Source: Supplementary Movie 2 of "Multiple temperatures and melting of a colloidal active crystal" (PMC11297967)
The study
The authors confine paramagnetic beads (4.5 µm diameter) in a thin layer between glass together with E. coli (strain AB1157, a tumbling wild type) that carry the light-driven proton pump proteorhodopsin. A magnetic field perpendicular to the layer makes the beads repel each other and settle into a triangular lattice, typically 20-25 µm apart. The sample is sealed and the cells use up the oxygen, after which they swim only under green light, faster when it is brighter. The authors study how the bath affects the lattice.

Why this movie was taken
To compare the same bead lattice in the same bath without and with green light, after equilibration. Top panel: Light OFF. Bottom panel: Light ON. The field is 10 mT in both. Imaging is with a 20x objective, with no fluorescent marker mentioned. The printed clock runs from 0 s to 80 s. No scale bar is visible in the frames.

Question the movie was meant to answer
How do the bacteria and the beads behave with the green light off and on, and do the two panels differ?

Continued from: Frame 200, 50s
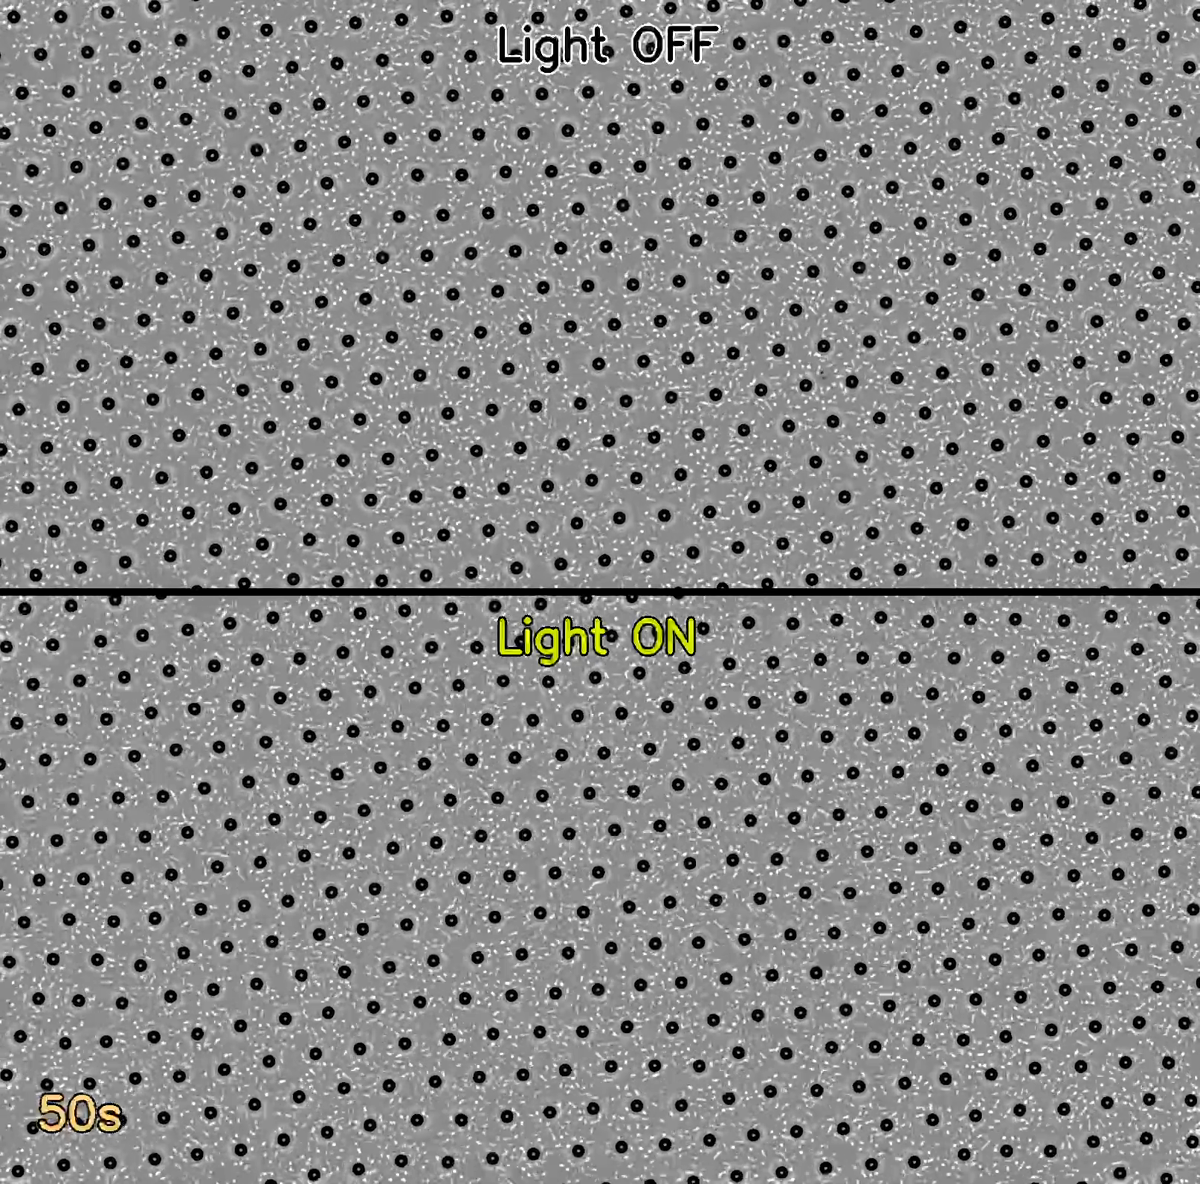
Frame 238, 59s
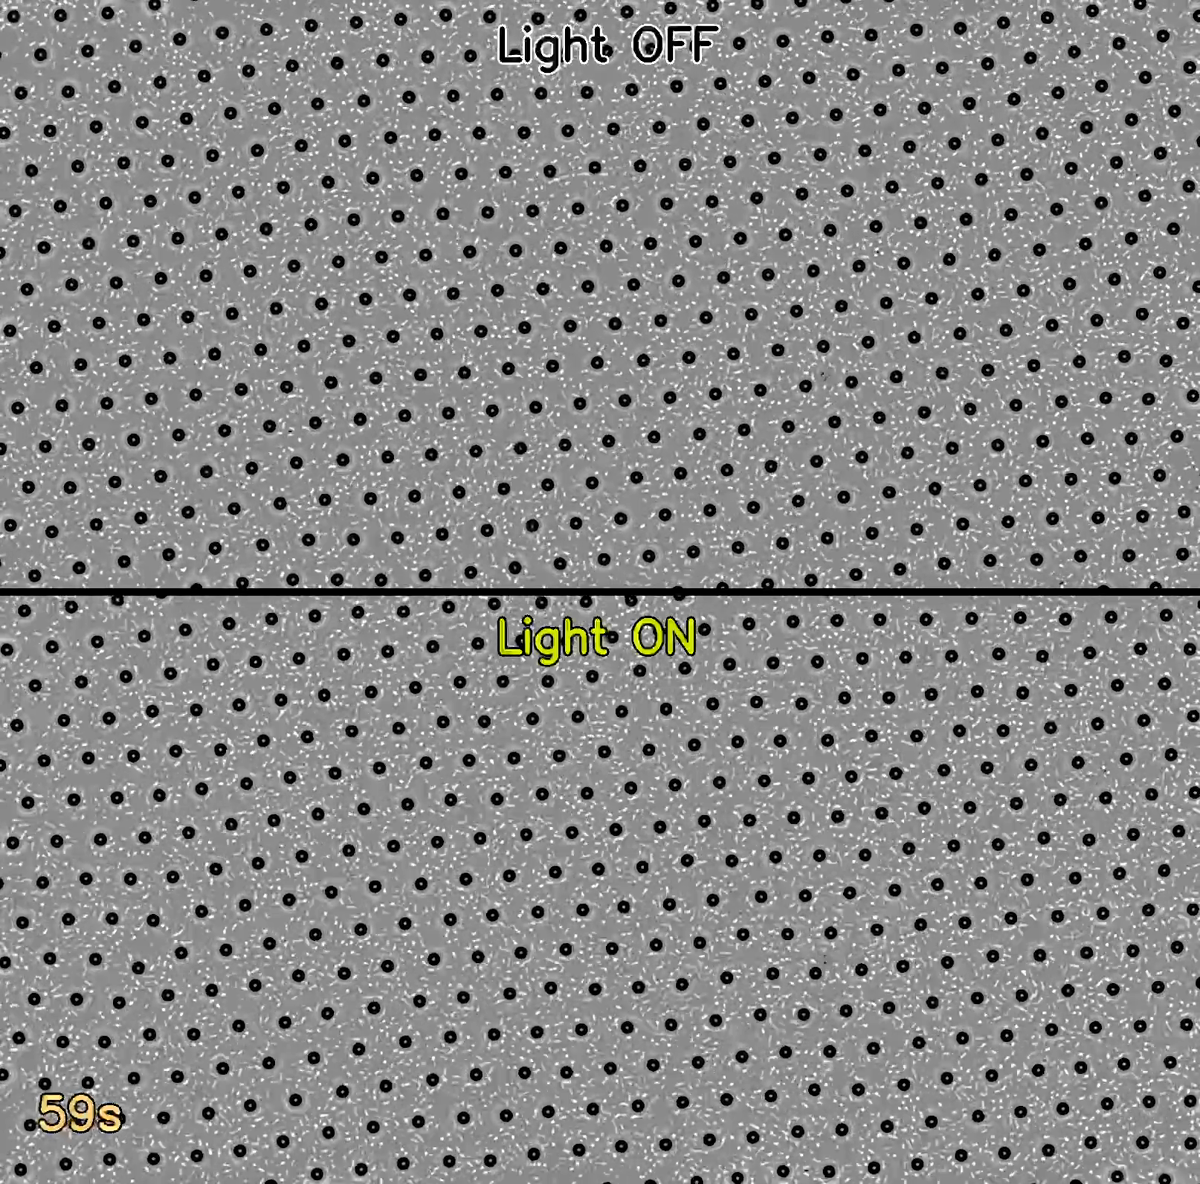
Over nine seconds, the longest wait so far, the swimmers still do not carry beads out of their magnetic cages. Most illuminated beads end about 1-2 µm or less from their 50 s positions and a few near 3 µm, with no clear neighbour exchanges. Dark beads typically move about half a micron.

Part of the lit motion is again shared. At one side, beads in about four neighbouring rows end roughly 1-2 µm the same way along the rows, while several in a row farther over end the opposite way. Such broad distortions change each gap only slightly, so repulsion resists them weakly and they probably relax more slowly than a single bead's rattle. Bacterial kicks can therefore move whole patches without disrupting the cages. In the dark lattice, where the cells are not swimming, adjacent beads share at least as large a fraction of their much smaller motion over the same nine seconds. Passive coupling between beads is therefore probably enough to form the patches, and flow stirred by swimmers need not be invoked.

Cells in both baths stay dispersed. The lit agitation shows no sustained decline, consistent with proteorhodopsin still powering the motors.

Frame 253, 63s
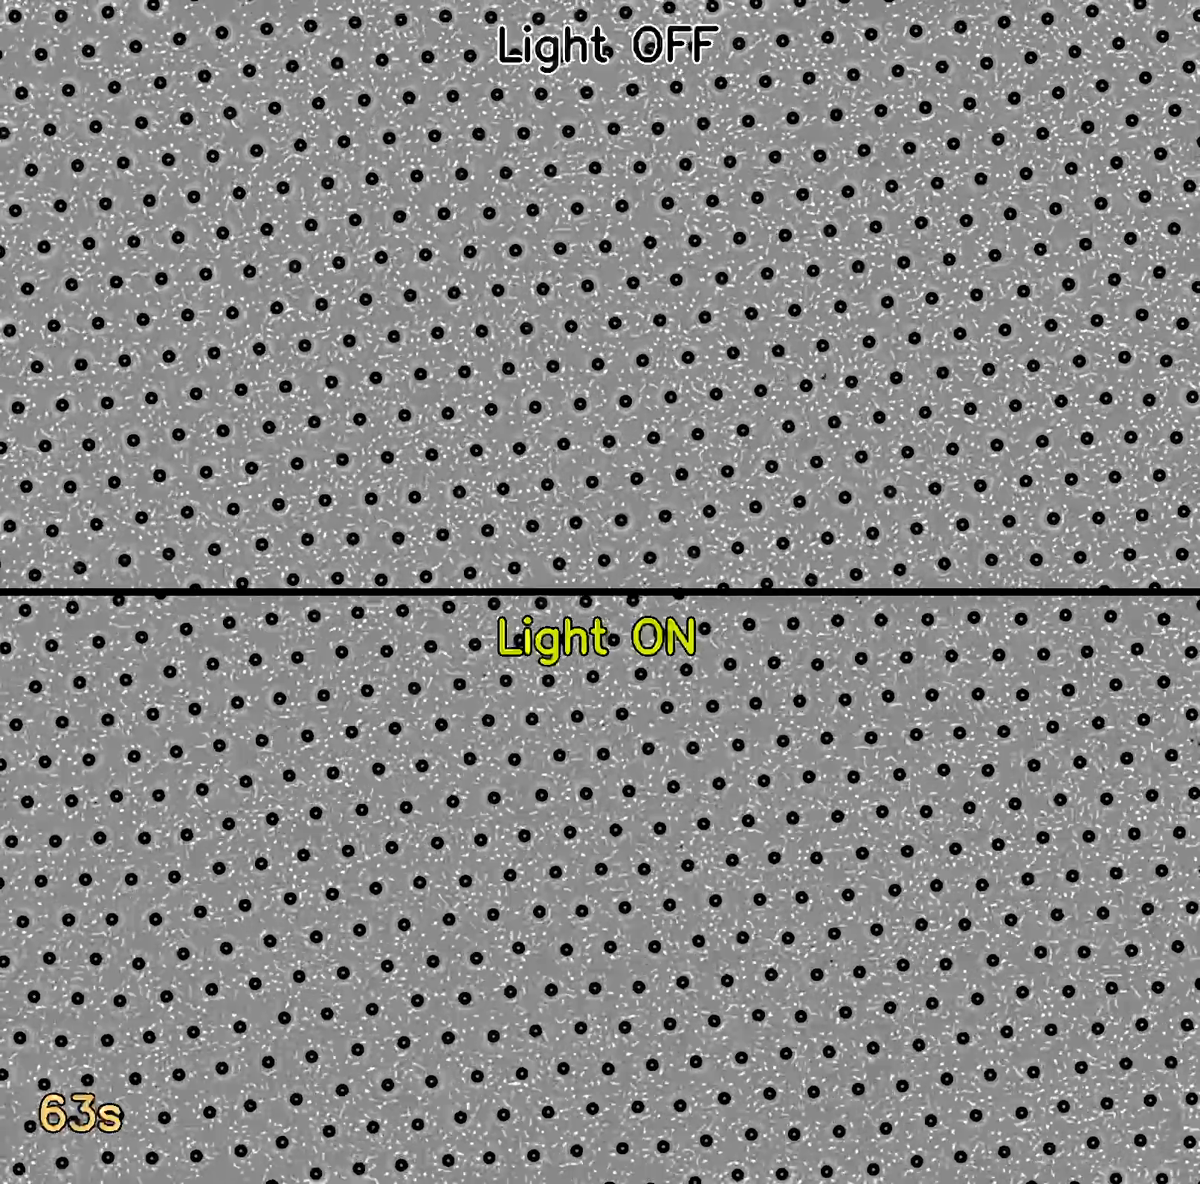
The lit bath stays in its driven steady state, with swimmers shaking the beads inside intact magnetic cages. Four seconds on, most illuminated beads lie about 1-2 µm or less from their 59 s positions and a few near 2-3 µm, with no clear neighbour exchanges. Dark beads mostly stay within about half a micron.

Beside the broad, easily bent patches described at 59 s, the lit lattice also shows a shorter-range distortion. Near its middle, two adjacent beads in one row end roughly 2 µm toward the next row while the beads facing them barely move, narrowing the gap by about a tenth. Dipolar repulsion rises steeply as beads approach, so this local squeeze should meet a stronger restoring push than a gentle bend shared across rows. Bacteria can evidently force such squeezes briefly, whether by collision or stirred flow, but the lattice has not let either bead through.

Cells remain dispersed in both baths.

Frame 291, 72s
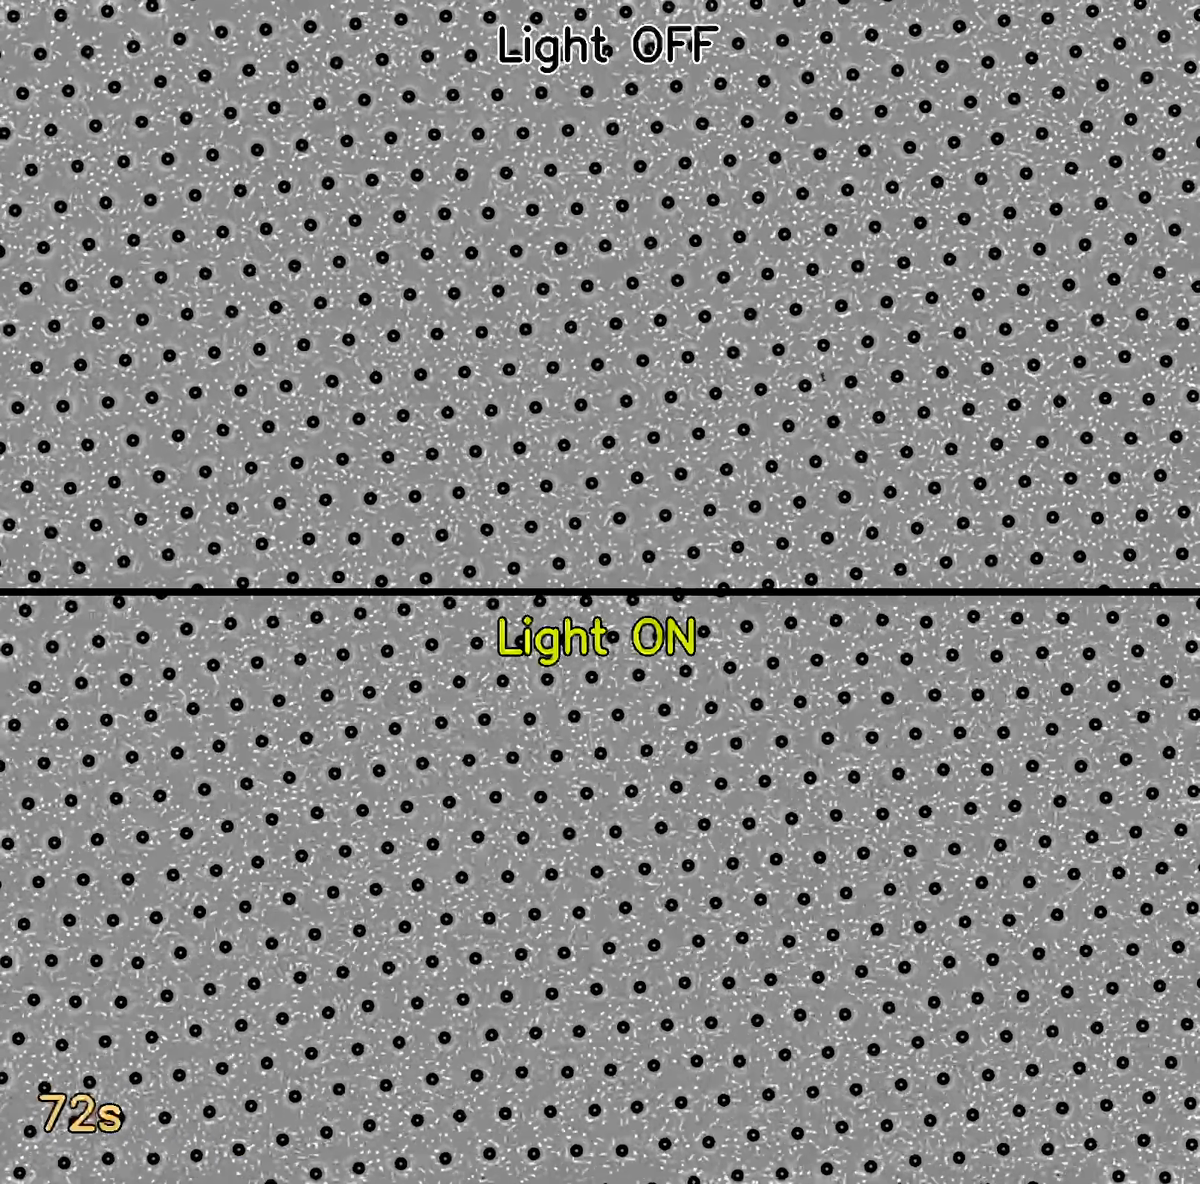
The swimmers keep the lit lattice in its driven steady state over another nine seconds. The typical lit bead ends about 1 µm from its 63 s position and a few near 3 µm away, with no clear neighbour exchanges. That is only about 15% farther than over the previous four seconds, so caging still holds. Dark beads typically move about 0.4 µm.

Near the middle of the lit lattice, a patch several rows deep shifts obliquely to the rows by about 1.5 µm on average. Its beads range from almost none to about 3 µm, and a few move the other way. Earlier shared shifts ran mostly along rows, so this patch shows that groups are also displaced partly across them. Where neighbouring rows move together, their gaps change less than if one bead moved alone, which probably keeps the repulsive resistance low. Dark neighbours share nearly as large a fraction of their motion, so bead-to-bead coupling can account for much of this, though flow from nearby swimmers could add to it.

Cells remain dispersed in both baths, and the lit agitation gives no sign that proteorhodopsin-driven propulsion is fading.

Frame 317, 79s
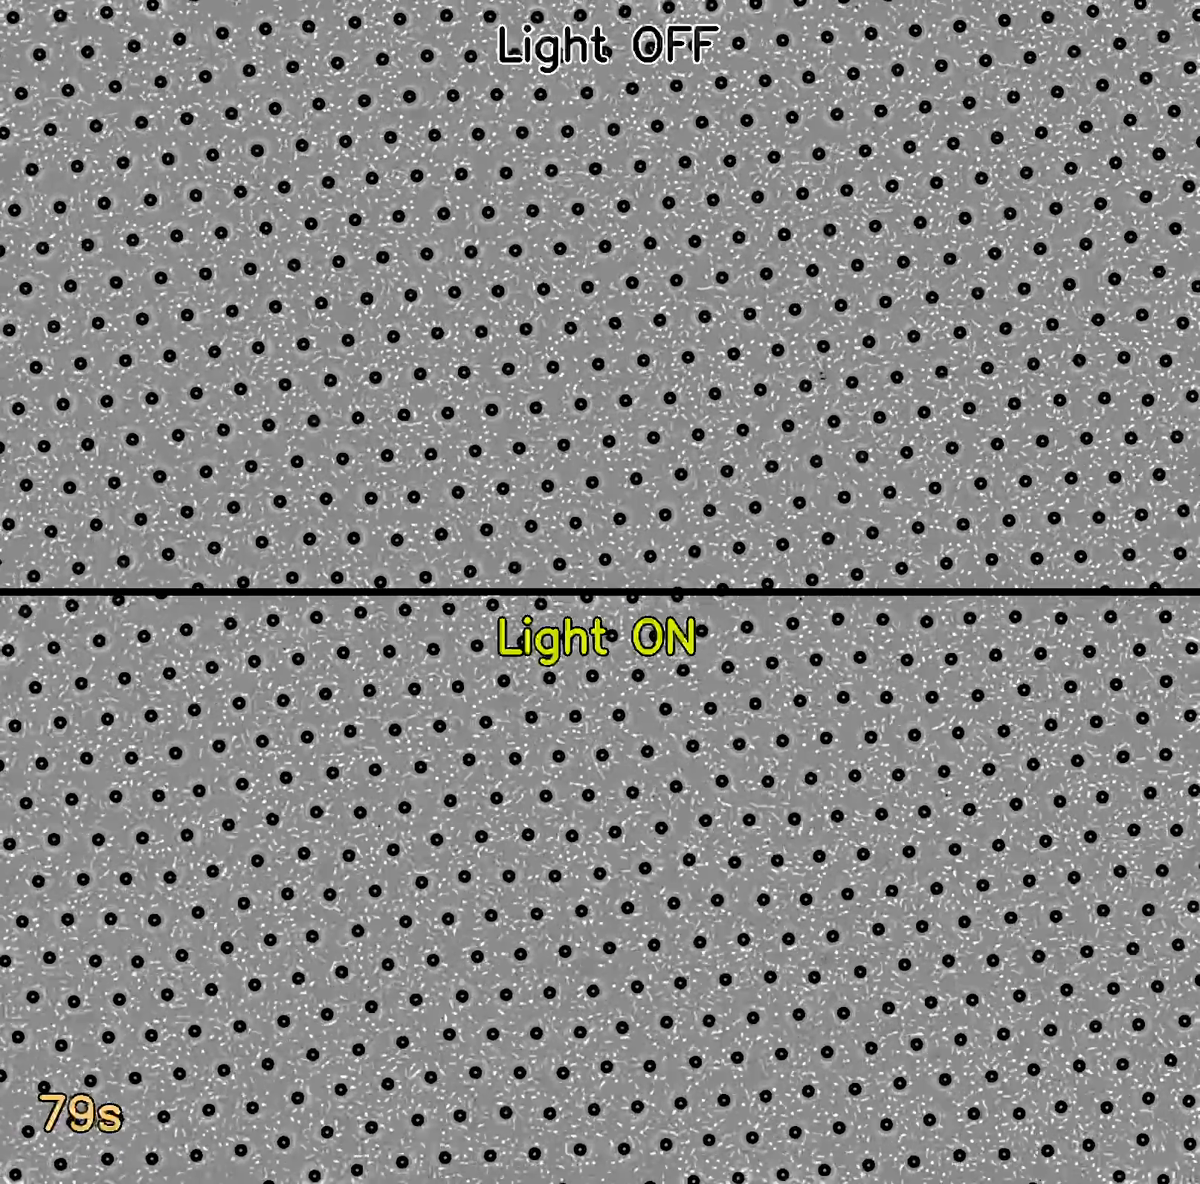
The swimmers are still driving the lit lattice without melting it as the movie nears its end, with magnetic repulsion containing their pushes. The typical lit bead ends about 1 µm from its 72 s position and a few near 3 µm away, with no clear neighbour exchanges. Dark beads typically move about 0.4 µm. Near the middle of the lit lattice, the patch displaced at 72 s swings about halfway back on average, though not every bead in it follows. That recoil is what elastic restoring forces would produce, and it shows a passing distortion instead of the start of a steady flow.

Across nearly 80 seconds, the contrast between the baths persists at the same field and with dispersed cells in both: dark cells jitter in place while lit cells swim. The simplest account is that proteorhodopsin keeps the flagellar motors supplied with protons, and swimming mainly adds agitation to an intact crystal. Whether this agitation acts like a higher temperature needs the full displacement statistics and their timing, and unresolved single-cell paths leave collision and stirred flow unseparated.

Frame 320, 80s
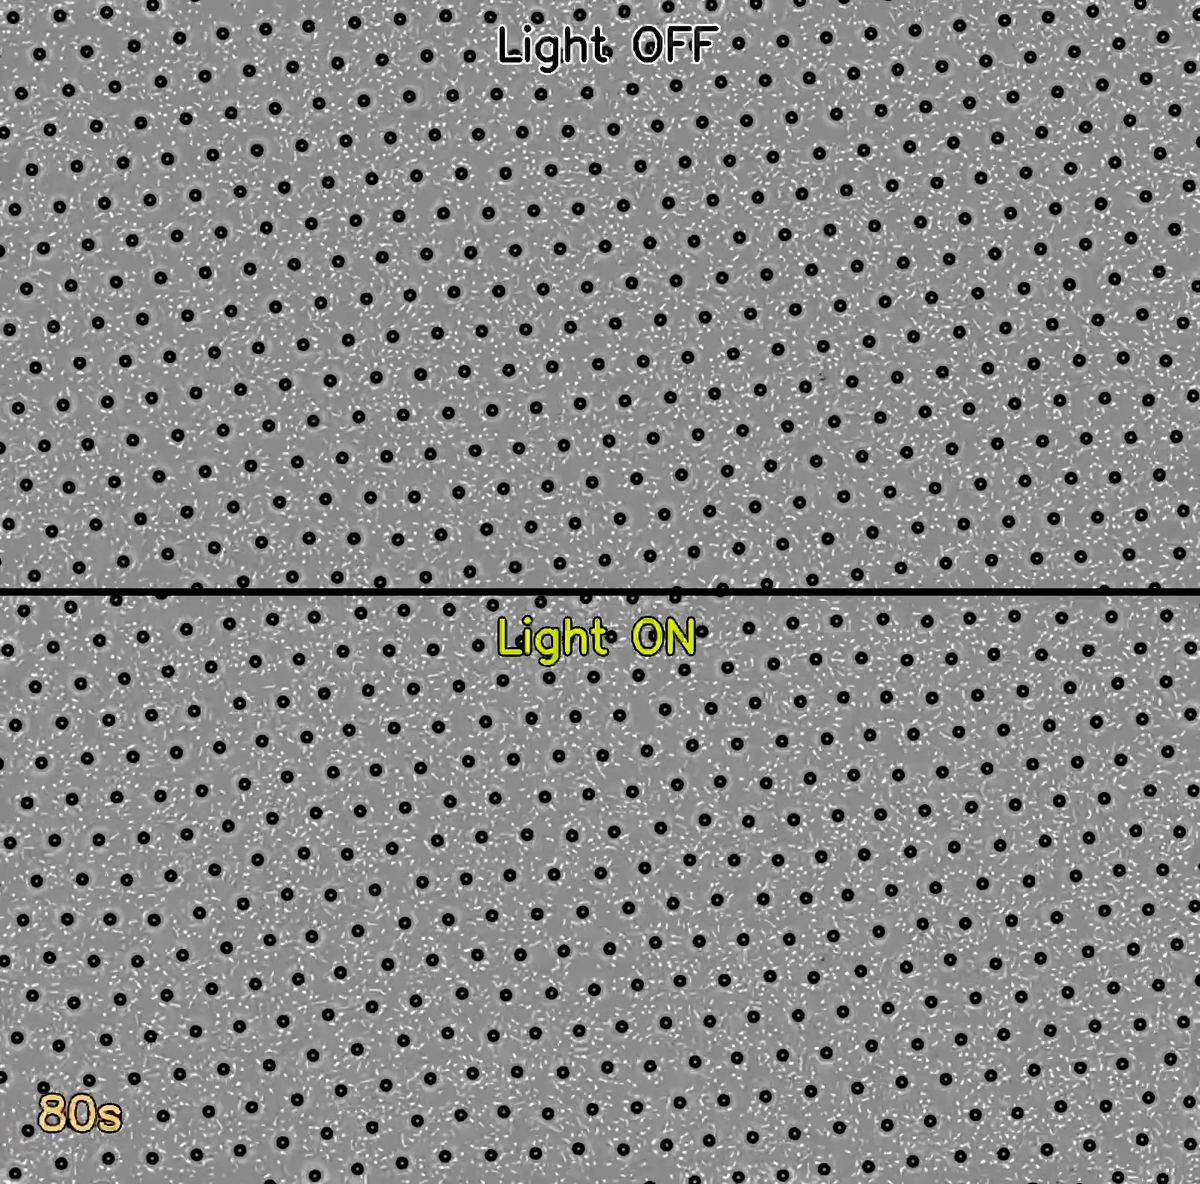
The lit bath ends the movie still shaking an intact lattice. Over this last interval, just under a second, the typical lit bead shifts by about 0.6 µm, with a few near 1-2 µm, and I see no neighbour exchanges. Dark beads typically shift by about 0.27 µm. These are nearly the same values as in the first second of the movie, so neither the kicks nor the cages have changed noticeably over 80 s. The lit shifts are again a little over half of those seen over six to nine seconds, which means a displaced bead takes a second or a few to relax in its cage.

At one side, beads in about three neighbouring rows shift slightly the same way along the rows, perhaps through shared flow or passed-on repulsion. Cells remain dispersed in both baths; the dark ones still hold their places while the lit ones rearrange between frames. The contrast persists to the end, consistent with proteorhodopsin-powered swimming as the main extra source of bead motion, although one pair of panels cannot exclude other differences, such as direct effects of the light.

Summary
Oxygen-starved E. coli use green light to power swimming: proteorhodopsin pumps protons out, and their return through the flagellar motors turns the flagella. In the dark, cells mostly jitter in place, by roughly 0.7 µm in a second, as Brownian motion would give. Under light, the cells' pattern changes as much in a quarter second as the dark pattern does in about two. The swimmers push on beads, directly or through the fluid, while dipolar repulsion draws beads back toward their sites. From 0 to 80 s both lattices stay triangular, without neighbour exchanges.

Taking the spacing as about 22 µm, lit beads typically shift 0.6 µm in the first second, 0.9 µm over three and 1.1 µm over nine, with a few reaching 3-4 µm. Dark beads shift 0.26, 0.4 and 0.45 µm. The growth slows because the beads are caged. Groups of lit beads also move together, bending or shearing rows (23, 41, 59, 72 s) without slip; a patch displaced at 72 s swings about halfway back by 79 s. The lit agitation does not fade.

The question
Yes, the panels differ in both bacteria and beads. Dark cells can be recognised from frame to frame, while lit cells rearrange almost fully between frames (0-1 s, and throughout). Light makes beads move about 2.5 times farther per interval (0-1, 10, 15, 23, 59, 72 s), or about sixfold in squared displacement, and makes rows more uneven, yet the lattice does not melt. A bead's memory of its position within its cage fades similarly in both panels, by about half in a second, so stronger kicks explain the larger lit motion better than softer cages do. Cells stay dispersed, without visible alignment or bead coating.

Runs, tumbles and single contacts are not resolved. Swimming is the likeliest cause of the extra bead motion, but without an illuminated cell-free lattice this movie cannot exclude direct light effects. Nor is a true effective temperature shown: lit beads make slightly more large excursions than a thermal spread would give, though beads with different cages are pooled.

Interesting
1. Beads move in patches under light, but dark neighbours share a similar fraction of their motion: almost none within a second, about a fifth to a quarter over six to nine seconds. Elastic coupling between beads is therefore the likelier cause, and swimmer-stirred flow probably adds little. I am fairly sure of the motion, moderately sure of the cause. Displacement correlations at several fields would test it: elastic patches should change with lattice stiffness.

2. Lit cells form no lasting coat on beads. Tight bead curvature and tumbling may let them leave quickly. I am moderately sure, as each bead's optical halo hides the closest cells. Fast imaging of contact times in smooth-swimming mutants and with larger beads would test this.

3. Both lattices creep between 0 and 80 s across the field, most at one side: about 1.2 µm on average in the dark and 2.4 µm along the rows under light, where some beads end 5-6 µm away. Stage drift, residual flow or soft long-wavelength lattice motion could contribute. I am sure of the creep, unsure of its origin. Stuck fiducial beads, cell-free controls and longer recordings would separate these.

